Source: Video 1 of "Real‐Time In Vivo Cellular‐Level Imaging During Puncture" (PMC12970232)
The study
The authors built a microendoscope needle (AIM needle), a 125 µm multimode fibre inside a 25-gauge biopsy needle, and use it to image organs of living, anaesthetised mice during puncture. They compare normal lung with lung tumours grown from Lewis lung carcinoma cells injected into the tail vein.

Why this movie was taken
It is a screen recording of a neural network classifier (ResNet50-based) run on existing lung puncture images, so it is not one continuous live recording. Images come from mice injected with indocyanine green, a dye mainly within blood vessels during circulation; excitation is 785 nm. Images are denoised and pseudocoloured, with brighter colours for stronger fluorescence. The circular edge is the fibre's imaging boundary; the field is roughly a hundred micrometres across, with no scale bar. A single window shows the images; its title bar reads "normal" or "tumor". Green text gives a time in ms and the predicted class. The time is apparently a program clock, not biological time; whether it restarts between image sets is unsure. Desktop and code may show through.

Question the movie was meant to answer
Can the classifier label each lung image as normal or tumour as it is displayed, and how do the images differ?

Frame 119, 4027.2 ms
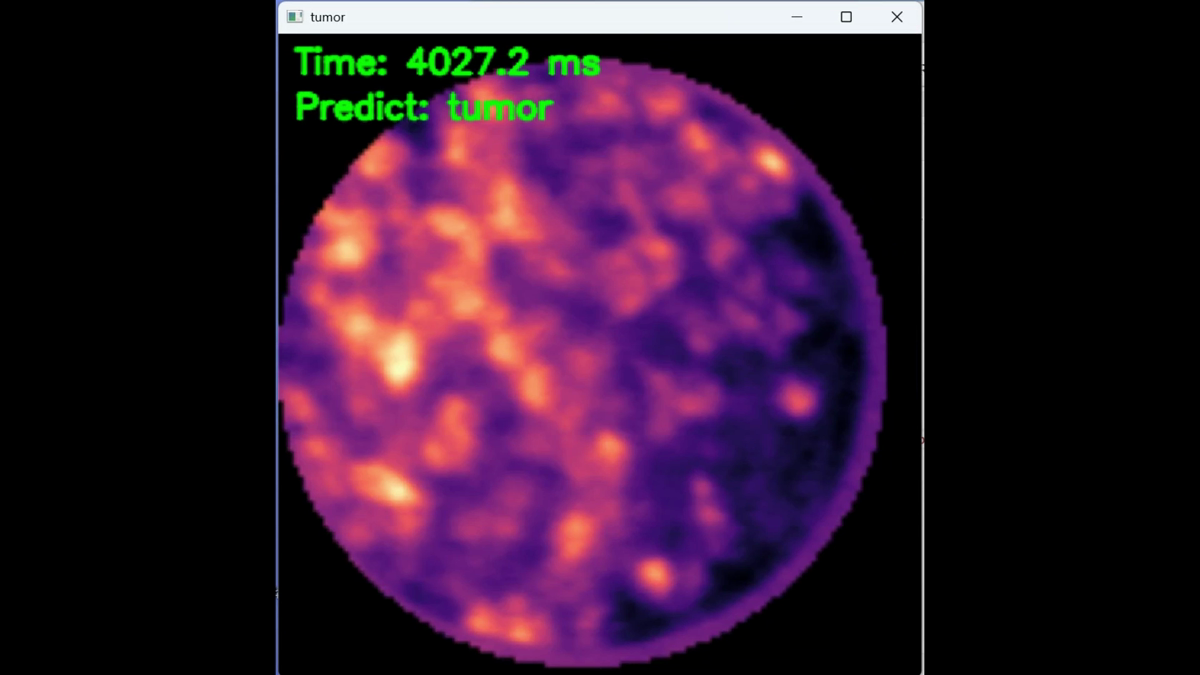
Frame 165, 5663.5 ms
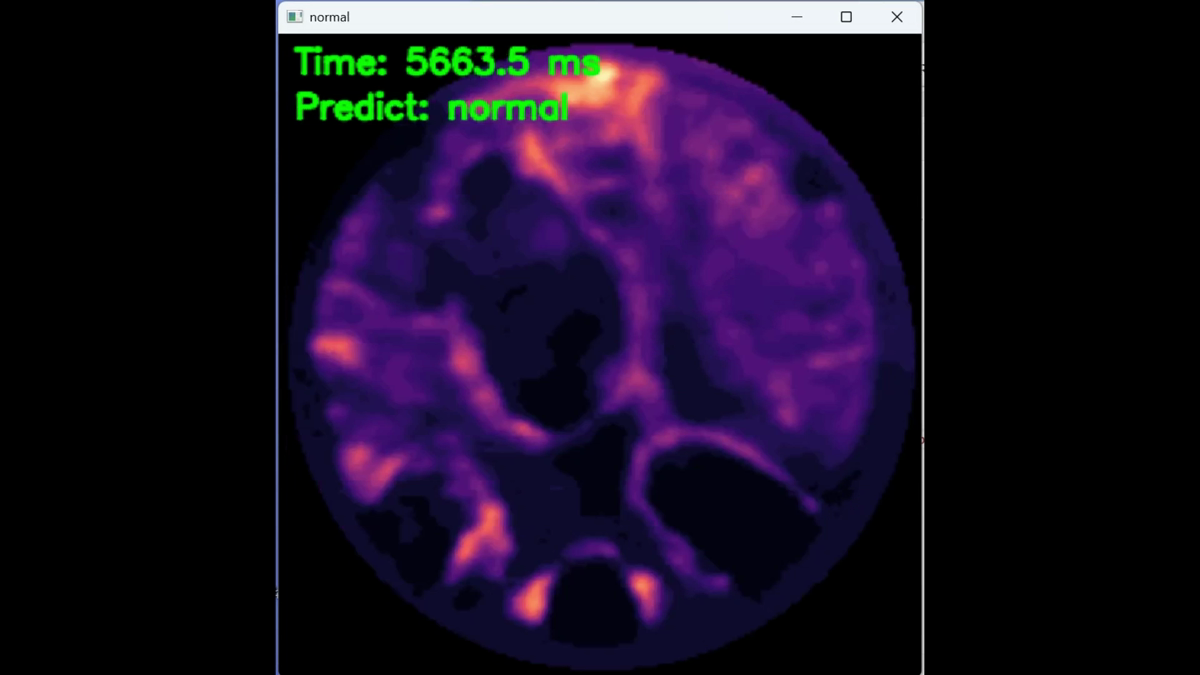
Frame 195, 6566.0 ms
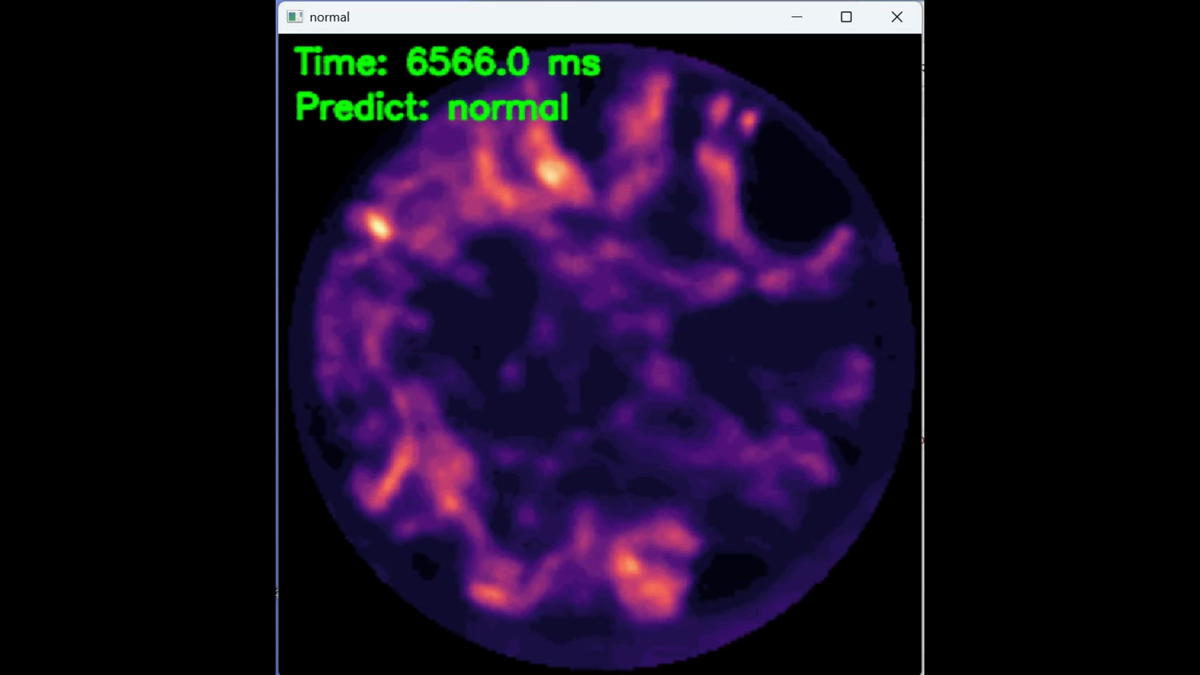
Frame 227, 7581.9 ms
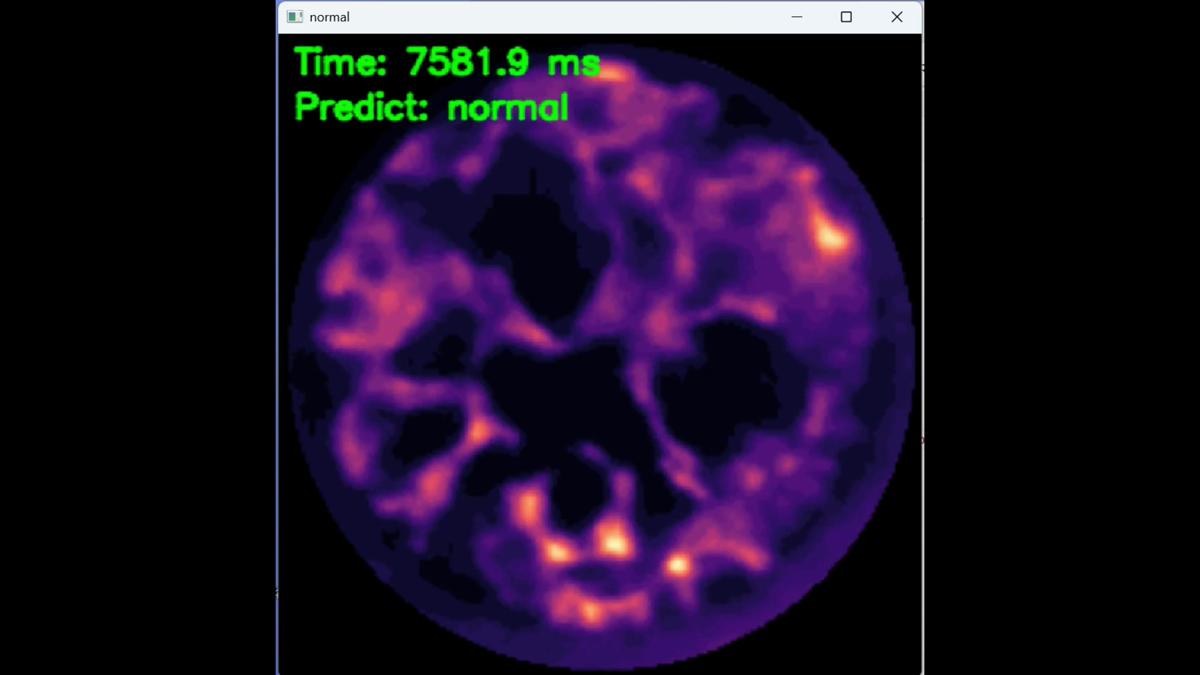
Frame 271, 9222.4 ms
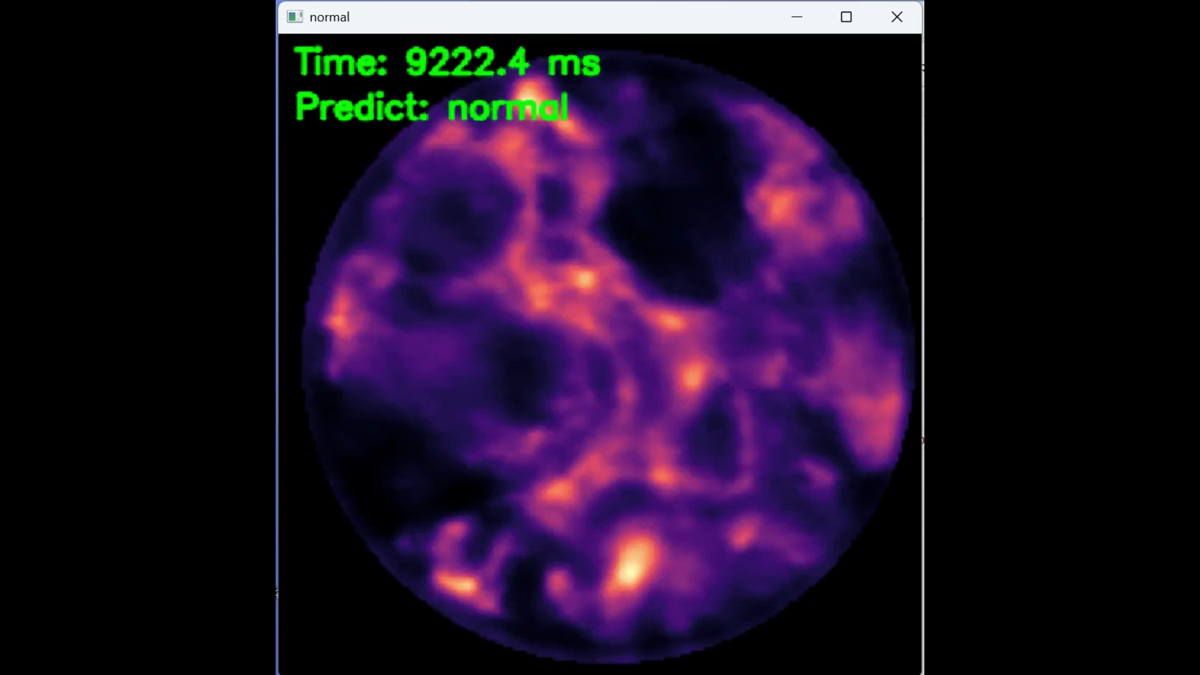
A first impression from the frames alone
Neighbouring airspaces change size in opposite directions. Seen: in frame 100 the oval is at its largest and a bright mottled patch sits where the small round airspace later appears. In frames 140-180 the oval is smaller and a clear dark disc with bright flanks has opened there. In frames 220 and 639 the oval is smaller again, while the central space is wide and the walls around it are thick and bright. Established: uniform inflation should enlarge neighbouring alveoli together. Inference: wall tension may be redistributed around the needle, so one alveolus gives way as another opens, or wall folding may turn the face-on sheet of frame 165 into the thicker, brighter walls of frame 220. An oblique shift of the optical plane could mimic both. The stills are not known to be in true order and site identity is probable, not certain.

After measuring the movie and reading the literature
Lung airspaces trade size between shuffled still images
In still images of one patch of mouse lung, one air space looks larger while its neighbour looks smaller, most likely because the needle imaged the patch at different depths and not because the air sacs pulled on each other.

The cause cannot be tested here: there is no depth stack at fixed inflation, no true time and no pressure. What can be tested is whether the airspaces change as described, in one neighbourhood shown in 9 of 46 shuffled stills.

An air sac seen in one optical plane can change size because it breathes, because it is squeezed, or because the plane crosses it elsewhere. The first reader saw neighbouring airspaces change in opposite directions and suggested that tension was passing from one to another.

Site identity is good for seven stills and weaker for 53 and 97. Similarity alone places all nine on one path, far better than random orders. Direction and time along it are unknown.

One opposite pair is real in the pixels. From still 173 to 219 the central star-shaped space grows and the right airspace shrinks. A second method agrees on direction in 20 of 20 settings for the right airspace and in 17 of 20 for the star. The rest fails or stays unsettled. The oval is not measurably larger in 97 than in 173, and its later shrinkage appears in only 8 of 20 settings. The methods disagree on the small round space after it appears. A dark lumen already lies at its site in 97 and 53, near the field edge. Wall width changes little. The seesaw between oval and round space, on which the tension idea rests, is not shown.

A change of section plane explains this best, though it is inferred. Fig. 6C prints two of these views as puncture depths of 1 and 1.3 mm, and the Methods describe stepwise advance and choice of focal plane. In a simulated rigid foam, a slice moved by 2-20 um makes 36-71% of changing neighbour pairs go opposite ways, so one such pair is unremarkable.

A loose end remains. Views labelled 300 um apart share junctions, though a mouse alveolus is about 58 um wide. Four landmarks fit a one-axis shortening to 0.66, so tissue may have been carried or compressed by the tip. The fit has two spare degrees of freedom, and the shrinkage it predicts in other airspaces is not robust.

Asynchronous alveolar motion is known in injured lung, and focal-plane error in alveolar area has been discussed. The other movie shows colon. Supplementary Fig. S3A could not be displayed. Verdict: partly real as an image change, probably a sectioning effect, and no evidence of alveolar mechanics.

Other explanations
1. Real one-axis compression or deflation (about 20%). FOR: four landmarks fit an affine map from 173 to 219, stretches 1.05 and 0.66, area factor 0.70, rms 0.5 um; the right airspace shrinks. AGAINST: only two spare degrees of freedom; the star grows; the oval's shrinkage is not robust, so an in-phase shrinkage of several airspaces is not shown; no pressure or time.
2. Tension redistribution or pendelluft, one alveolus giving way as another opens (about 5%). AGAINST: no measured fall of the oval while the small lumen opens, 97 to 173. Not strictly excluded for the star and right airspace.
3. Wall folding with thickening (about 2%). AGAINST: little change in mean wall width.
4. Drift, field-edge cropping or display as sole cause (about 3%). The junction drifts about 12 um from 173 to 219, which helps explain the late appearance of the small round space. Denoising and stepped dark levels blur boundaries. Does not explain the star's growth.

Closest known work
Nearest opened: PMC12970232 (source): the same views as depth sections; does not measure airspace change.
PMC7145899 (review, opened in part): paradoxical alveolar motion and pendelluft in injured mouse lung, citing Tabuchi 2016, which was not opened. Same idea of out-of-phase alveoli; differs in having ventilation phase, injury, subpleural view, no needle.
PMC4348649 (passages): mouse alveoli 58 um, inflation 0-25%, mean 6.7%. Same heterogeneity; true breathing phase.
PMC3966245 (passages): discusses the focal plane cutting alveoli off-centre as an area error, but argues it is constant in its data. Rabbit, subpleural.
PMC3061808 (opened): rat subpleural alveolar areas against pressure, averaged.
Left as new: only that views labelled 0.3 mm apart share wall junctions; this is a question about depth labels or tissue drag, not a finding on alveolar mechanics. Nothing on needle-tip airspace trade-off was found in 8 searches of open papers.

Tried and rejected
'Three neighbours shrink together by similar factors' was my first reading; withdrawn because the threshold method does not support it for the oval and disagrees with itself on the small round space. Constant junction-to-node distance (29.4-30.4 um) first looked like proof of no in-plane strain; rejected because the vector rotates. The small round centre's template track jumped at the field edge and was replaced by a lumen measure. The link from stills 7, 523, 189 to 97 (best 0.39-0.40) sits at the top of the between-scene range and was not used. Single settings in a check leak into adjoining dark tissue. A check returned nothing and was rerun as checks. Other normal scenes also change between stills (correlations 0.66-0.95 in one set, one still of another set unmatched), but their areas were not measured.

